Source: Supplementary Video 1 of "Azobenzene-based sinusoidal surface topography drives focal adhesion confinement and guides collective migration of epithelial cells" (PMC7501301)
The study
The authors use laser interference to write smooth, wave-like (sinusoidal) ridges, 150-250 nm deep, on thin films of an azobenzene glass coated with collagen I. They grow MDCK II cells (dog kidney epithelial line) on them and study how surface shape affects cell layers.

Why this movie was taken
It compares untreated, wild-type MDCK II cells after seeding on three ridge spacings and on flat film. Phase contrast, no fluorescent marker. Four panels: top left 500 nm pattern, top right 1 µm pattern, bottom left 2.8 µm pattern, each with a flat region on the right of the panel; bottom right all flat. In the first frame the patterned regions look brighter than the flat ones. The methods say the pattern direction is placed vertically in images. A printed clock reads 84:00 hours at the last frame; the frame interval is not stated for this movie (20 min in the paper's migration imaging). No scale bar is visible.

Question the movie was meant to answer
Do the shape, orientation and movement of cells and colonies differ between the surfaces as the cells grow?

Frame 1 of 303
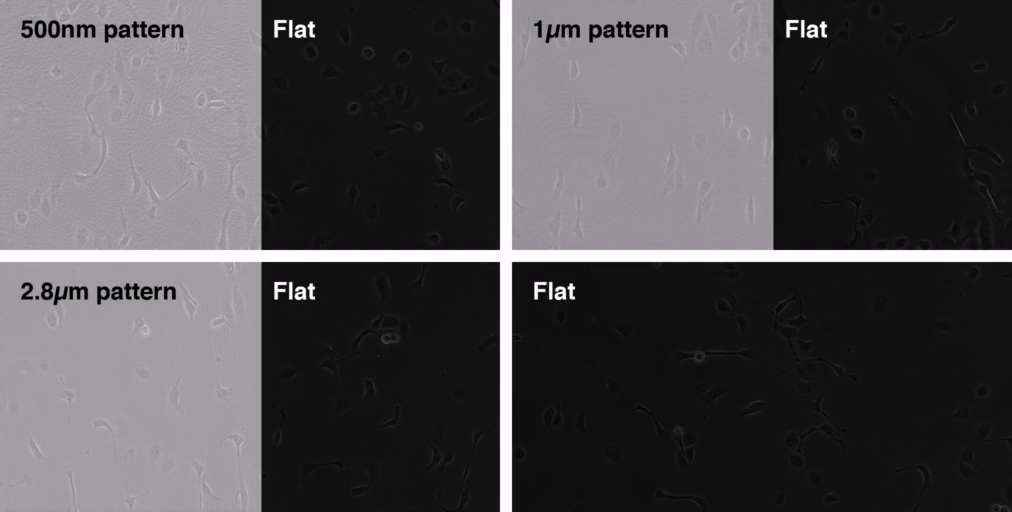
These are MDCK II kidney epithelial cells, sparse and mostly single, that have attached to collagen I and begun to spread but have not yet built an epithelium. Such cells are known to grip collagen through integrins, whose clustering into focal adhesions anchors contractile actin bundles, while lamellipodia push the edge forward. When neighbours meet, E-cadherin junctions couple them into colonies that grow by division toward a confluent sheet. The experiment asks whether ridges only 150-250 nm deep can bias this machinery (contact guidance), and whether the bias survives once cells are also pulling on one another.

Many cells are already flattened or drawn into spindles, with a few still rounded, so adhesion is well under way. On the 1 µm ridges, most elongated cells lie along the stated ridge direction, including slim bipolar cells and a small cluster. Probably their adhesions and actin bundles mature more readily along ridges than across them. On the 500 nm and 2.8 µm patterns some cells are also stretched that way, but bent and multipolar shapes make alignment less uniform. On flat film, cells elongate too, but in varied directions, and some touch in branching chains. Elongation therefore does not require ridges; its shared direction is the candidate effect. One frame cannot show whether movement is guided too.

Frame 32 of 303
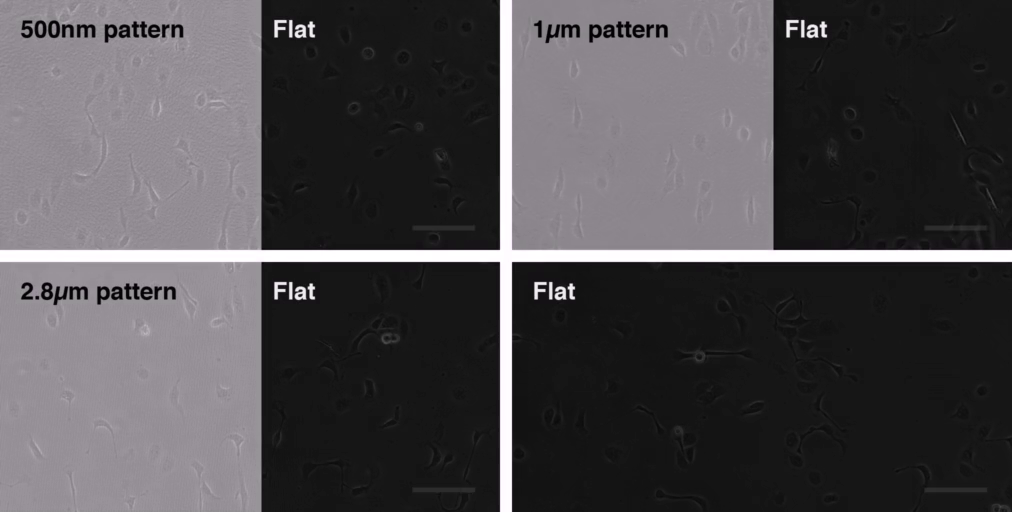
The cells show no visible biological change over this interval. On all three ridge spacings and on flat film, the same cells keep their positions, outlines and contacts. Spindle cells on the 1 µm ridges neither slide nor extend, the small cluster there does not rearrange, rounded cells neither spread nor divide, and the branching chains on flat film hold their shape.

Such uniform stillness is unlikely to be physiology. Sparse, spreading MDCK cells normally ruffle and shift their edges within tens of minutes, and 31 frames at the paper's 20 min interval would span about ten hours. Probably the opening image is being held while scale bars are introduced, so little or no culture time has passed. The stillness is therefore not evidence that adhesions have locked the cells in place, and the ridges' effect on movement remains untested. The alignment seen at the start is still a single snapshot.

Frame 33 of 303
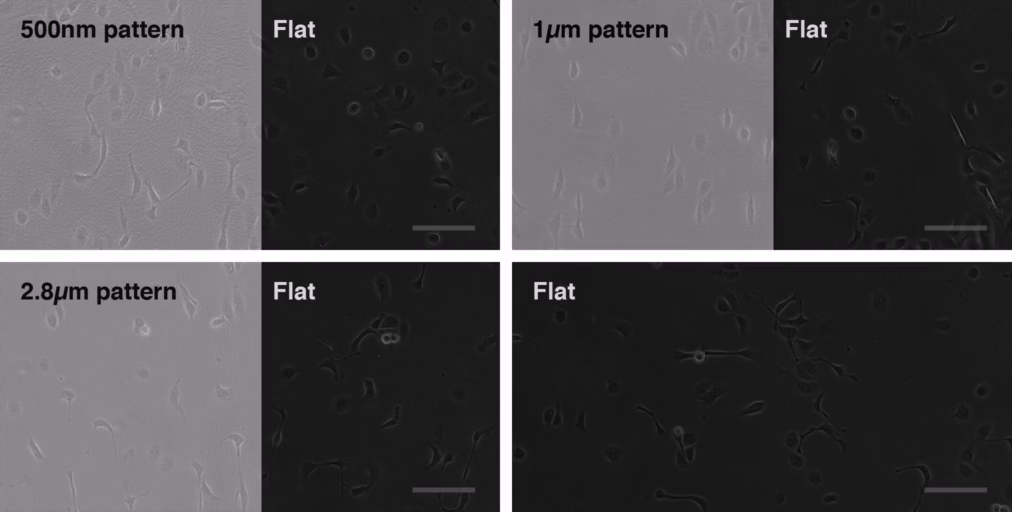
The cells make no resolvable move in this single step. On the 1 µm ridges, the slim spindle cells keep their positions and their alignment with the ridges, the small cluster stays together, and the rounded cell near the flat border remains rounded. On flat film, the branching chains and joined cells also keep their arrangement.

One cell on the 1 µm ridges has a slightly clearer halo, and the cluster's lower edge looks more distinct. A cell beginning to round, or a lamella shifting, could look like this, but the ridged background dims and the flat background brightens at the same moment, so neither counts as an event.

Such an opposite, even change over whole regions, with every cell fixed, most likely means the opening image is still being held while an overlay fades. The system is therefore still sparse, with shape biased along the 1 µm ridges but guided movement untested.

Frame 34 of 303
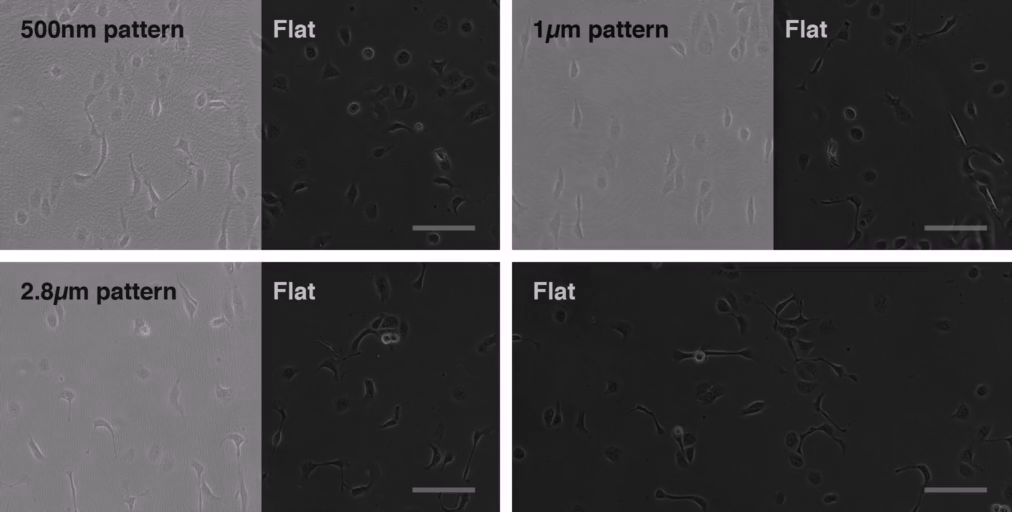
The cells again make no resolvable move. On the 500 nm ridges, the long curved chain, the spindle cells and a thin oblique process that points toward an oval neighbour without clearly touching it keep their shape. On the 2.8 µm ridges, the bright rounded cell beside its flatter neighbour neither spreads nor divides, and cells on flat film are equally still.

The ridged regions dim evenly while the flat regions brighten. That sharpens cell outlines without moving any edge, so it is probably an overlay marking the surfaces being faded out, not thickening or rounding of cells. This favours the held opening image over a first time-lapse step, and it makes the clearer halo and cluster edge in the previous note almost certainly display effects.

Little or no culture time has probably passed, so the stillness says nothing about adhesion strength or guided migration.

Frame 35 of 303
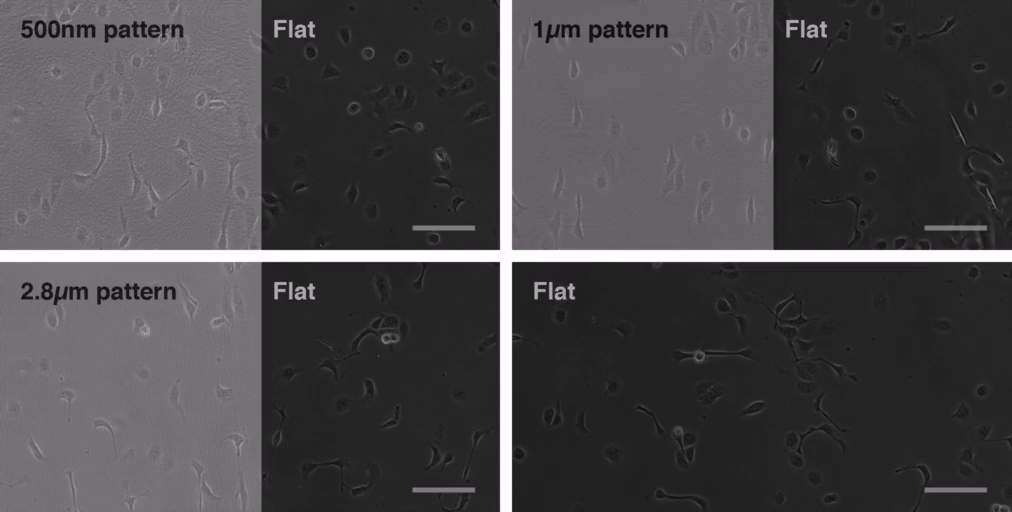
The cells still show no resolvable movement. On the 500 nm ridges, the curved chain, the neighbouring spindle cells and the thin oblique process keep the same tips and contacts. On the 2.8 µm ridges, the bright rounded cell neither flattens nor divides, and the small multipolar cells keep their points. The patterned areas dim further, and the flat areas brighten, without any cell edge shifting, which again fits a fading overlay on a held image, so the stillness says nothing about adhesion or migration.

Faint, regular, near-vertical striations on the 2.8 µm surface, probably the ridges themselves, support the stated pattern direction. Each cell there spans several ridges. Some spindle cells lie roughly along them, but a short cell near the flat border lies across and others extend several points. At this moment the 2.8 µm ridges therefore do not impose one axis on every cell; whether they bias movement remains untested.

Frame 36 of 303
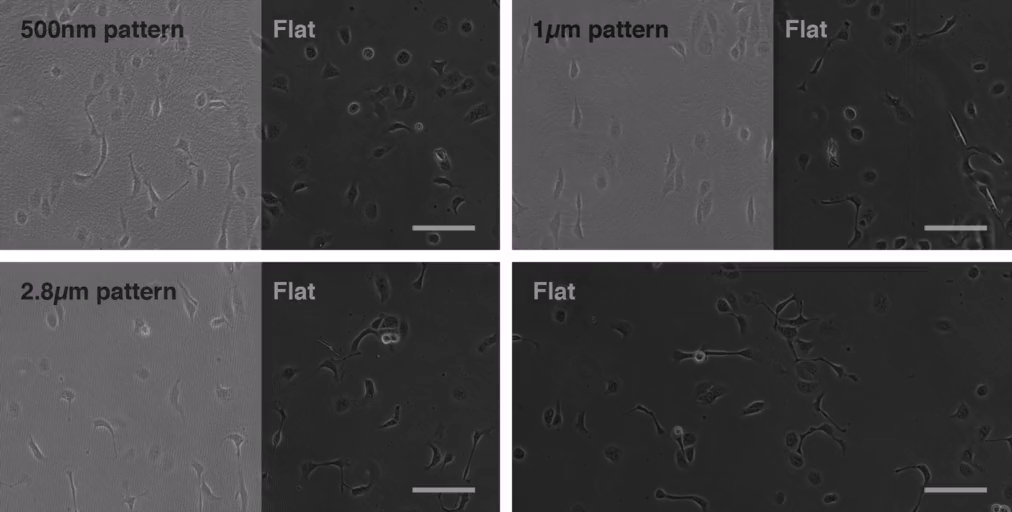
The cells again show no resolvable movement. On the 500 nm ridges the curved chain, the spindle cells and the short cell lying across the ridge direction keep every tip and bend, and the rounded cell on the 2.8 µm ridges neither flattens nor divides. The patterned areas keep dimming and the flat areas brightening, so this is still most likely the held opening image and says nothing about adhesion strength or migration.

The thin oblique process on the 500 nm ridges may be a free protrusion or a trailing tail, since its far tip does not clearly reach the oval cell it points to. Either way, it runs obliquely to the stated ridge direction, so the 500 nm ridges do not confine every extension to their axis. A single pose cannot show whether it is advancing or retracting.

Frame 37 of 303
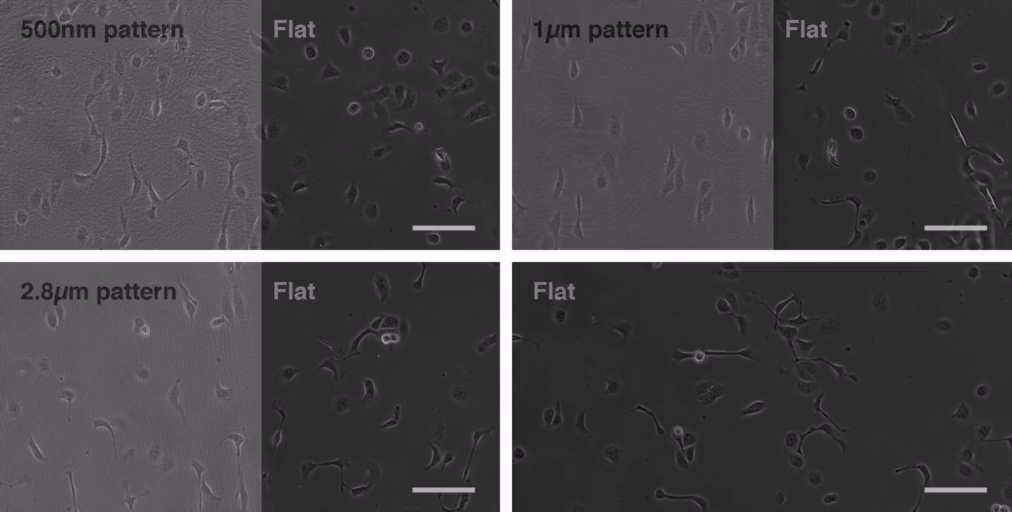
The cells still make no resolvable move. On the 500 nm ridges, the curved chain, the spindle cells and the thin oblique process keep their tips and bends, and on the 2.8 µm ridges the rounded cell stays rounded beside its flatter neighbour. The patterned areas dim and the flat areas brighten once more, so this is still most likely the held opening image, and it tells us nothing about adhesion strength or guided migration.

At the border of the 500 nm region, one cell or a touching pair appears to lie across the marked edge, with part of it on ridges and part on flat film. If the marked edge matches the real pattern edge, adhesions there would meet both surfaces at once. The cell or pair shows no obvious stretching along the ridge direction, but a single pose cannot tell whether it will favour one side.

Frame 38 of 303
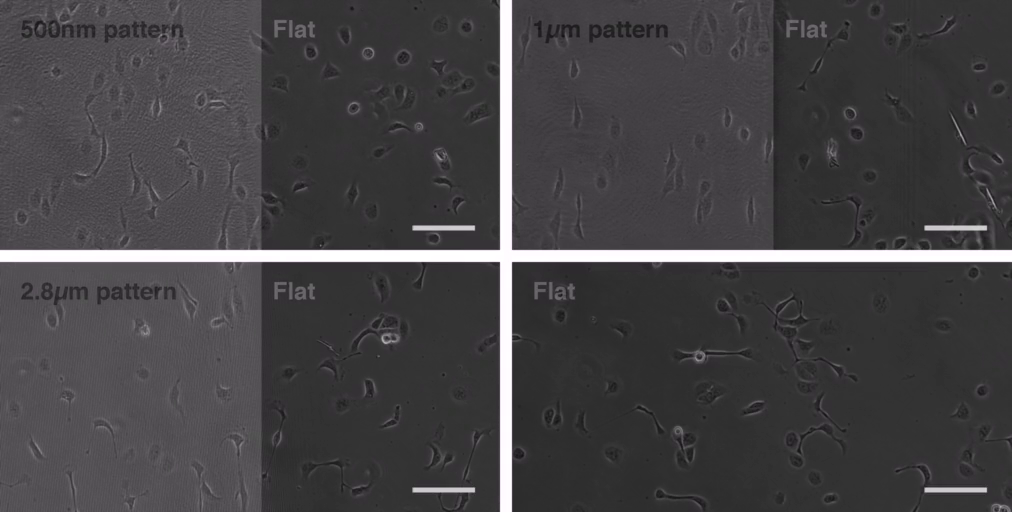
The cells still make no resolvable move. On the 500 nm ridges the curved chain, the spindle cells and the thin oblique process keep their tips and bends, and on the 2.8 µm ridges the rounded cell neither flattens nor divides. The overlay goes on fading on ridged and flat areas alike, so this is still most likely the held opening image and not evidence about adhesion strength or guided migration.

With the highlight weaker, the object at the 500 nm border looks more like two touching cells than one, because a bright line separates two darker bodies. The left cell appears to straddle the marked edge while its partner lies on flat film. They could be daughters of a recent division or neighbours that met by chance; one pose cannot separate these, and phase contrast cannot show whether an E-cadherin junction has formed between them.

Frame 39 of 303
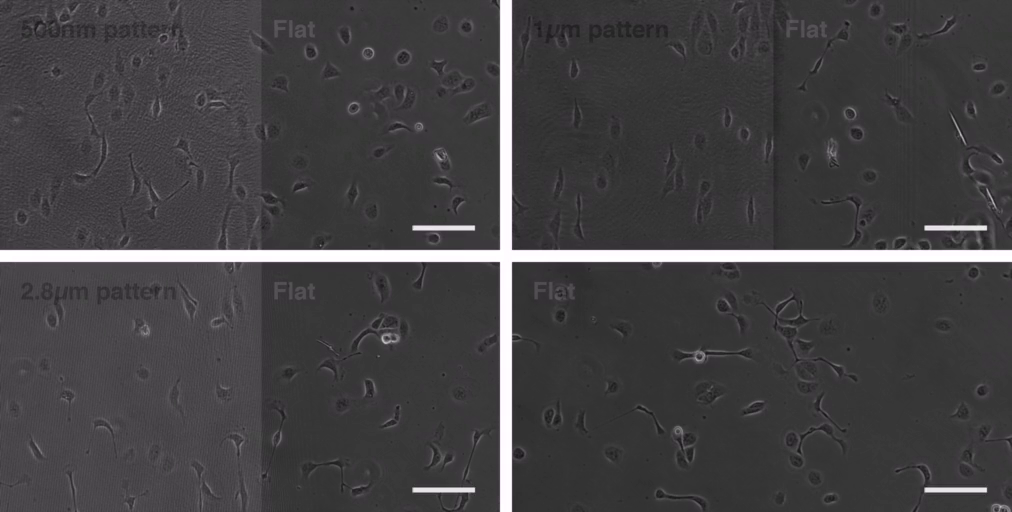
The cells still make no resolvable move. On the 1 µm ridges the spindle cells keep both tips, the three-cell cluster keeps its outline, and the rounded cell near the border neither spreads nor divides. The overlay and printed labels are nearly gone, still without any cell edge shifting, so this is still most likely the held opening image and says nothing about adhesion strength or migration.

With the highlight on the 1 µm ridges almost gone, the cells there can be compared more fairly with those on the adjoining flat film. The spindle cells and the cluster's pointed ends still lie along the stated ridge direction, so that alignment was not a product of the highlight. Several oval or rounded cells among them show little elongation. Perhaps they have not yet polarised, or are spreading more evenly; one pose cannot say. The ridges therefore bias the axis of cells that are stretched, without stretching every cell.

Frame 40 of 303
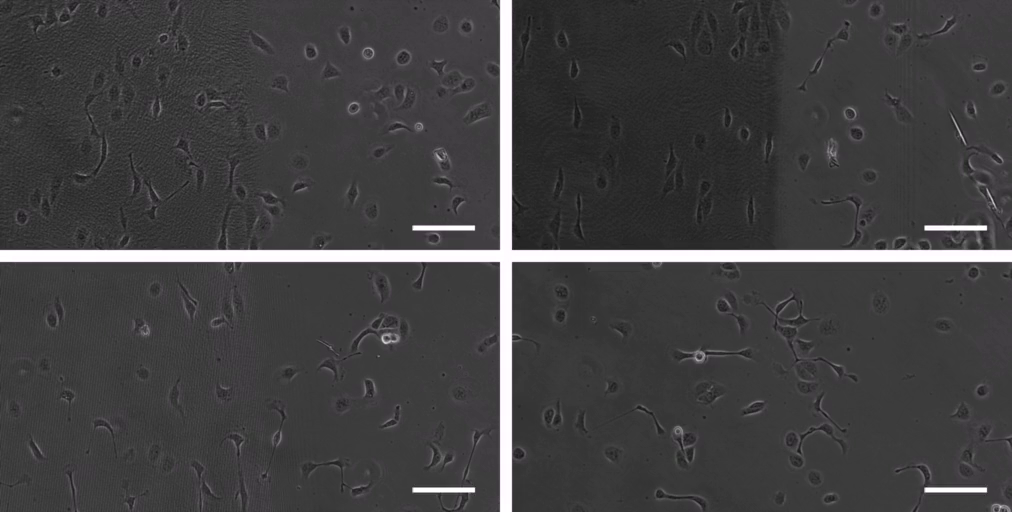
The cells still make no resolvable move. On the 500 nm ridges the curved chain, the spindle cells and the oblique process keep every tip and bend, and on the 2.8 µm ridges the forked spindle cell and the short cell beside it are unchanged. The highlight and labels have gone, so the oval cell now visible on the 2.8 µm ridges was uncovered, not newly arrived.

The film's own texture now marks the borders. At the 500 nm edge it fades out gradually around the touching pair, so the earlier reading that the left cell straddles ridges and flat film is uncertain; both may lie on nearly flat surface. At the 1 µm edge, a slim cell just inside the ridges lies along them, consistent with alignment persisting almost to the border. With the opening overlay cleared, later steps can begin to test movement.

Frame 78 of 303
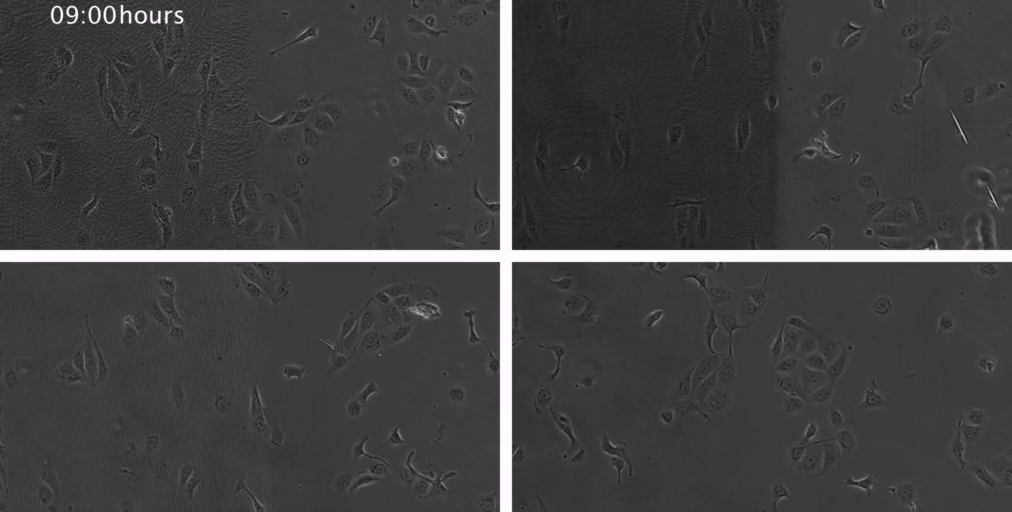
The cells are now moving, and many are changing from loners and chains into compact colonies. The clock advances 20 min per frame from frame 51, confirming that the earlier stillness was a held image. On flat film, the branching chains keep rearranging for about 5 h, then draw together into broad islands of closely packed cells. Probably E-cadherin contacts form, and actomyosin tension shortens the long processes while lamellae spread. Nine hours is less than a typical MDCK cell cycle (a 16 h doubling time fits other sheets, PMC7498264), so meeting and merging probably contribute more than division.

On the 1 µm ridges, spindle cells lengthen and shift but mostly stay along the ridges, and touching cells form narrow stacks. Guidance therefore outlasts many shape changes, though a small branched cell and a short crosswise one escape it. On the 500 nm ridges, colonies also form, some stretched along the ridges; on 2.8 µm, small groups keep pointed ends. Movement is biased too: about 60% of cell steps on each ridge spacing run within 30° of the ridges, against 34-45% on flat film, where chance gives a third. Part of this may be long cells extending rather than crawling.

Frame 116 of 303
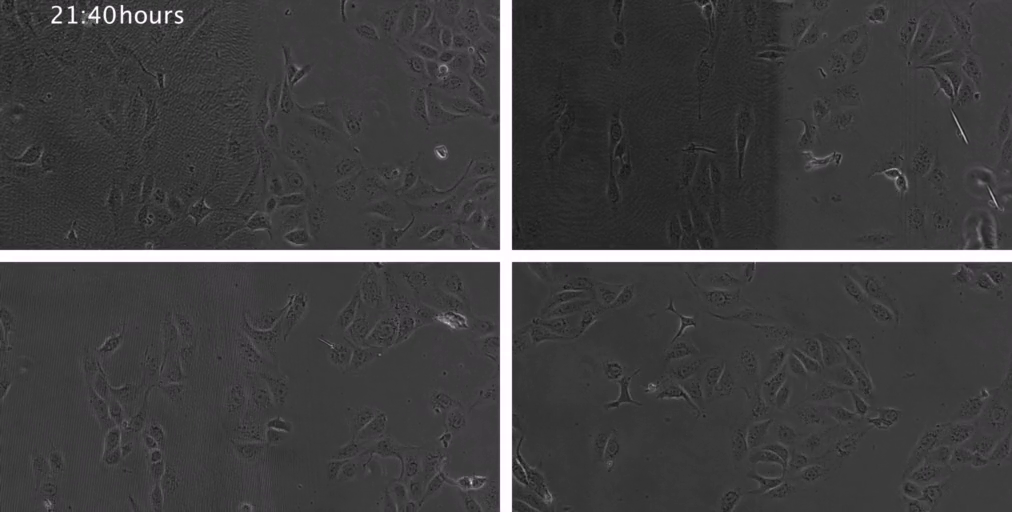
The colonies stay fluid while the cells add numbers, and guidance now shows in groups as well as single cells. On flat film, the central island takes in a smaller neighbouring group by about 11 h and rounds up until about 15 h; then its cells stretch, shuffle and loosen as it joins neighbours by 21:40. Compaction was therefore not a final state; probably junctions are continually remodelled while peripheral cells pull outward with lamellipodia. A bright rounded doublet near 11 h, followed by flatter cells there, suggests a division, so proliferation probably now adds to merging.

On 2.8 µm ridges, a compact cluster opens into long files roughly along the ridges, so contact does not erase guidance; neighbours may tow one another along the favoured axis. On 1 µm ridges, cells remain in slender files separated by empty lanes, and one small group, with a crosswise cell or broad front leading, advances two to three cell lengths along the ridges. Guided movement is clearest here: about 74% of cell steps on 1 µm run within 30° of the ridges, 65% on 2.8 µm and 57% on 500 nm, against 33-44% on flat film. On 500 nm ridges, cells spread into a looser, broader network reaching the flat border.

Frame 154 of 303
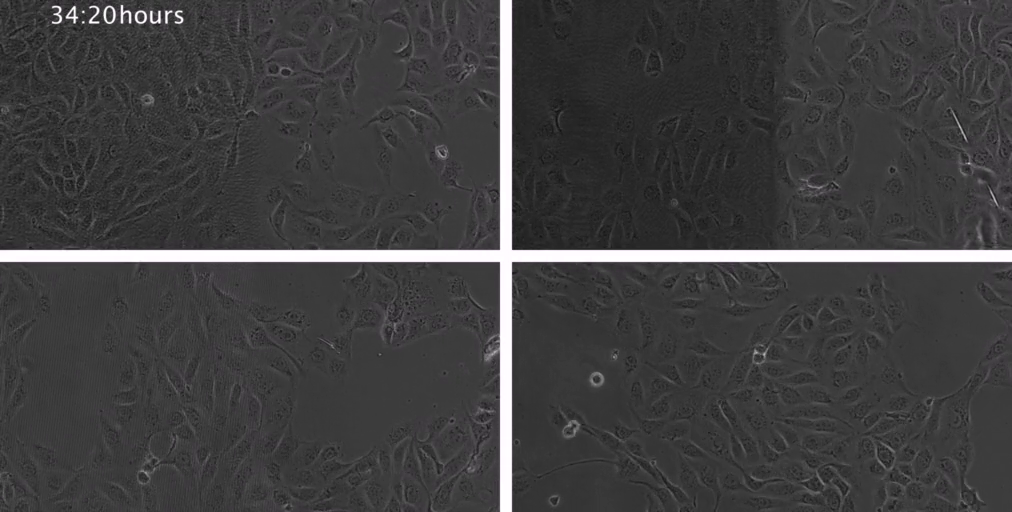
The populations are growing from separate groups into broad sheets, and crowding now reshapes guidance. Bright paired cells appear on flat film, for example near 26 h, and look like dividing cells or new daughters, so proliferation probably contributes alongside migration into the field.

On 2.8 µm ridges, the narrow files of 23:40 flatten and join sideways into a sheet whose cells still mostly lie along the ridges, so guidance survives there. On 1 µm ridges, long spindles persist to about 28 h, then broader cells fill some lanes; the led group loses its crosswise front near 23 h, then merges and spreads. On the 500 nm ridges, cells first thin out while a stripe crowds the flat film along the border near 23-26 h; then a dense front enters from the far side and nearly covers the ridges. Many of its cells pack obliquely, and the shared axis almost vanishes, so neighbours probably outweigh shallow, closely spaced ridges.

On flat film, the islands merge into curved streams, showing local alignment without ridges. Beside the 2.8 µm pattern, a large gap keeps a smooth, concave, nearly stalled upper edge, perhaps held by an actomyosin cable.

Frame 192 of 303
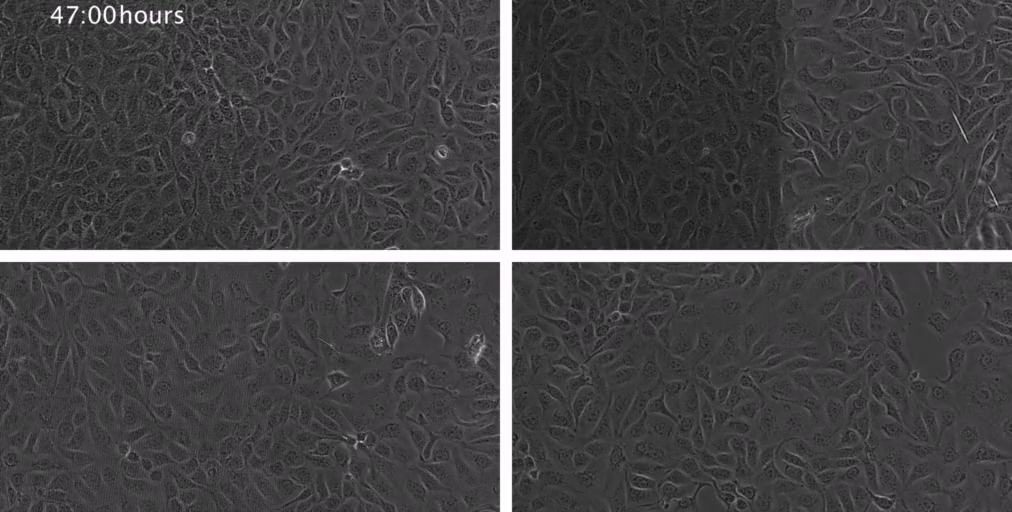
The cells are closing their last large gaps and approaching confluence, so crowding increasingly sets their shape. Beside the 500 nm ridges, broad, thinly spread cells first cover the open flat film by about 40 h. Smaller, closely packed cells then fill it, first near the dense ridged side, probably through both inward movement and division. The border is no barrier.

On 1 µm ridges, a bright two-lobed cell at 36:20 and a doublet at 38:40 suggest divisions. Long cells still follow the ridges at 42:40, but by 47:00 many are shorter and more varied in direction; neighbours probably now limit elongation. On 2.8 µm ridges, the wide bare lane far from the flat border fills by about 42 h, and as it fills the shared axis weakens without vanishing, while cells on flat film form local streams without one overall direction.

The gap beside the 2.8 µm pattern closes by about 47 h, so its smooth edge was only temporarily stalled. Its scalloped borders at 40:40 fit tension between anchored cells, but a cable remains unproven. One gap persists in the all-flat panel.

